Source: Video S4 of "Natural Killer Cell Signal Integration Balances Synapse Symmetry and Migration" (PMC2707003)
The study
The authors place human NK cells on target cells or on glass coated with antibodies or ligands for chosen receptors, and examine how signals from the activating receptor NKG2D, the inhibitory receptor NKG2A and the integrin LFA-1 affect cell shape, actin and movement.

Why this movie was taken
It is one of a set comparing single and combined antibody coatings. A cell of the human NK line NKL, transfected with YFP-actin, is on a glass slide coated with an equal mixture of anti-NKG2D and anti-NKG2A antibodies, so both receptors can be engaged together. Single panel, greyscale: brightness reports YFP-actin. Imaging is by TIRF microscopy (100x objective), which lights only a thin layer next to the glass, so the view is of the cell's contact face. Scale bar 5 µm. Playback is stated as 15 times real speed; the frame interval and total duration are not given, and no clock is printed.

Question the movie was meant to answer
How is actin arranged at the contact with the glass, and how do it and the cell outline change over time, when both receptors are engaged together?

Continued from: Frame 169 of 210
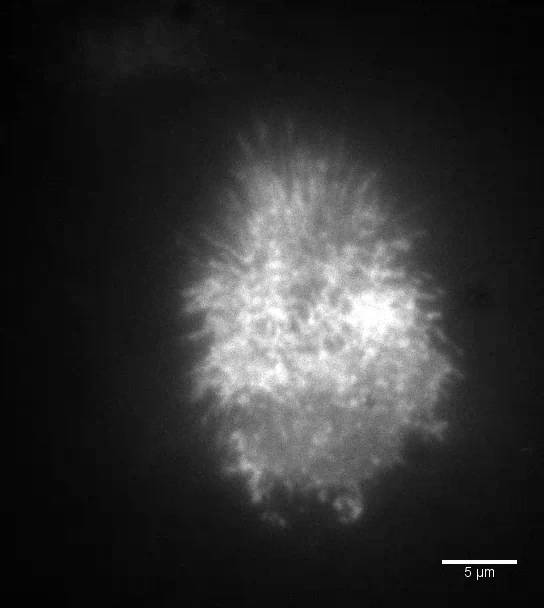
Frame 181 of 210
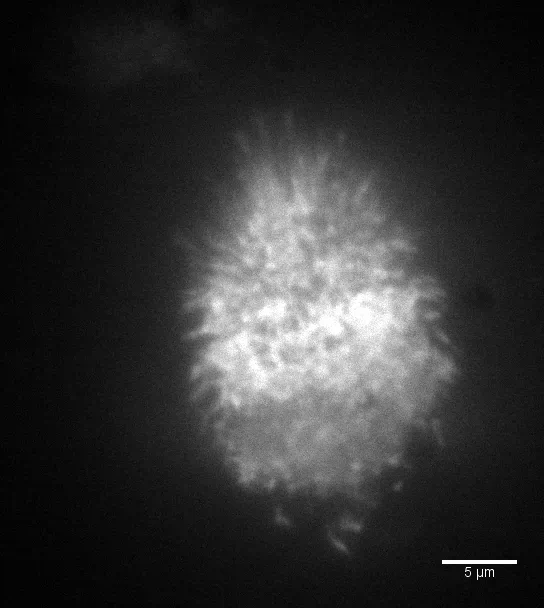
The NK cell is extending its dense flank actin towards the cell centre while its newest protrusions at the sheet's front break up. A second bright focus condenses beside the flank patch early on, then joins it, leaving an oblique band about 5 µm long as the patch itself becomes less compact. Local assembly or contraction of linked actin could build this band, though closer membrane apposition would also brighten it. On its sheet side, gaps briefly align into a slit, which then divides into rounded openings at sites that were already actin-poor.

At the front, the ring closes into a compact wedge and then fragments into short rods, one about 2 µm further out, with no visible actin bridge to the rim. These could be touchdown points of a ruffle or spike lifted between contacts. The front corner's ragged strand meanwhile draws back by about 1 µm or loses its actin, and the side fork thins to a streak. The restarted protrusion therefore again brings no broad advance, and the overall footprint changes little.

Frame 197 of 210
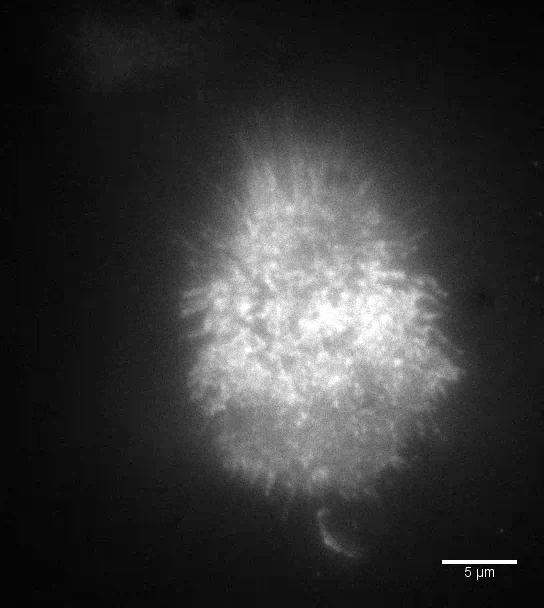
The NK cell is joining its outlying rods into one curved structure, while its dense flank actin shifts towards the cell centre. Beyond the sheet's front, the separate rods become a continuous arc about 4 µm long that brightens, then dims late. This supports my idea that they were touchdown points of one ruffle or fold, with Arp2/3-type assembly probably along its edge. The arc still shows no broad actin connection to the rim.

The front corner away from the flank patch fires another brief burst: its foci brighten early, then fade to a fringe of short spikes without clear advance. The side streak also fades.

The flank patch first compacts, then the oblique band divides into a bright mass nearer the cell centre and a looser flank portion. Contraction or relocated assembly could do this, as could closer apposition. Two central gaps that had stayed actin-poor through most of the movie now become shallower and fill or break up, while several others remain, so even long-lived openings can close. Individual far-end spikes lose contrast, although that end as a whole brightens a little and the footprint continues to recover.

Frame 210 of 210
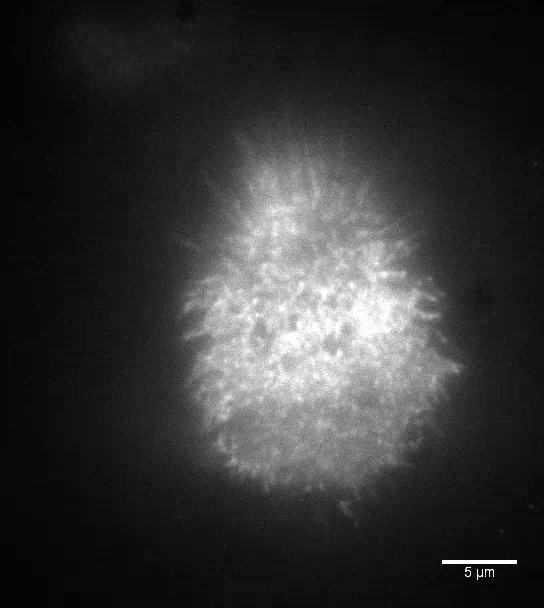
The NK cell ends the movie still spread, dismantling the outlying arc and regathering dense actin toward the flank. The arc thins and breaks up early; a small focus then appears nearer the front rim and becomes a short forked structure, fitting another brief Arp2/3-type burst or ruffle touchdown. Foci renew along the front corner away from the flank patch, without net advance.

The bright mass near the cell centre loosens as actin concentrates about 3 µm back toward the flank, so its inward shift was again temporary. Nearby, rounded gaps about 1 µm wide stand out between ridges. The far-end spikes I called faint are distinct again.

The contact has recovered close to its first area but not exactly its first position: the sheet's rim keeps a gain of nearly 1 µm, and the spike end's bright margin remains about 1 µm further in, so the footprint's centre has moved roughly 1 µm toward the sheet. No clean peripheral actin ring has formed. In this cell, co-engaging NKG2A has therefore not abolished spreading, actin turnover or rearward flow at the sheet, perhaps because NKG2D signalling persists. This movie alone cannot show how much NKG2A restrains it.

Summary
An NK cell weighs activating and inhibitory receptors at its contact with a target. In other work, NKG2D drives Vav1–Rac signalling and actin assembly, and inhibitory receptors recruit SHP-1, which can dephosphorylate Vav1 (PMC2538587). Here the NKL cell is already spread at frame 1, over about 18 by 23 µm, and stays spread through frame 210. No clock is printed; sister movies at the same stated speed carry clocks reading 1 s per frame, so this one probably covers about 3.5 minutes.

Three actin zones persist and behave differently. At the smooth sheet, actin assembles at the rim and moves rearward, at about 0.01–0.03 µm per frame generally and up to 0.07 at the front corner (frames 115–160), while small ruffle-like protrusions come and go (frames 46, 106, 197). The central mesh does not flow: its ridges fluctuate, but its main actin-poor gaps keep their sites for most or all of the movie. At the far end, spike tips hold while the actin signal between them falls and later partly recovers (lowest near frame 157). A dense actin patch near one flank is present from frame 1 and loosens and tightens around that site, with one late excursion toward the centre (frame 197). Brightness appears rescaled in each frame, so overall gain or loss of actin cannot be read, and membrane moving within the TIRF layer could cause some changes.

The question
The movie answers this partly. On the dual coating, actin forms an irregular network across the contact, with a dense off-centre patch, radial spikes and a ragged rim, but no clean, continuous peripheral ring (frames 1, 46, 75, 131, 210). The outline changes slowly: the sheet's rim gains nearly 1 µm by frame 70 and keeps it, the margin opposite the flank patch reaches out and returns (frames 60–146), and the spike end's bright margin recedes about 2 µm by frame 146 and recovers about half. The footprint shrinks by about a tenth near frame 157, then regrows, ending about 1 µm further toward the sheet.

In the sister movies, one cell each, anti-NKG2D alone takes a cell from scattered spikes to a peripheral ring with a cleared centre in about 100 frames, while anti-NKG2A alone leaves a smaller, punctate contact that changes little. Fixed NKL cells also form rings on anti-NKG2D but not on anti-NKG2A (PMC3172219). The dual-coated cell thus spreads widely but lacks the NKG2D-type ring, consistent with NKG2A altering how actin is organised without stopping spreading or flow. The initial spreading was not filmed, receptor engagement was not measured, and an earlier ring could have been missed.

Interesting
1. Actin flows inward through the sheet while the network behind it stands still (frames 11–181). In other work, flow is fast at activating NK synapses (about 0.15 µm/s at the margin) and slow at inhibitory ones, and it affects SHP-1 activity (PMC9367451). I am confident of the flow; at a probable 1 s per frame it would be slower than that activating value, but the cells and coatings differ. Measuring flow on each coating, with CK-666 or a myosin inhibitor, would test whether NKG2A slows it.

2. The flank actin patch and neighbouring gaps last for most of the movie (frames 1–190), though their edges change. They may mark stable sites of adhesion, signalling or membrane folding. The persistence is clear; what holds it is a guess, and actin itself need not increase. Imaging a membrane dye with phospho-Vav1, myosin and lytic granules would separate these.

3. The cell keeps spikes at one end and a sheet at the other, yet shifts only about 1 µm (frames 1–210). It may be polarised but held by the immobilised antibodies, or lack LFA-1 traction; the cause is a guess. Adding ICAM-1, or lowering antibody density, while tracking the centrosome would test it.

4. A faint patch beyond the spike end becomes detectable by about frame 90 and grows until about frame 145. It is probably a second, dimmer cell settling. If so, its spreading would show what this coating permits at first contact.

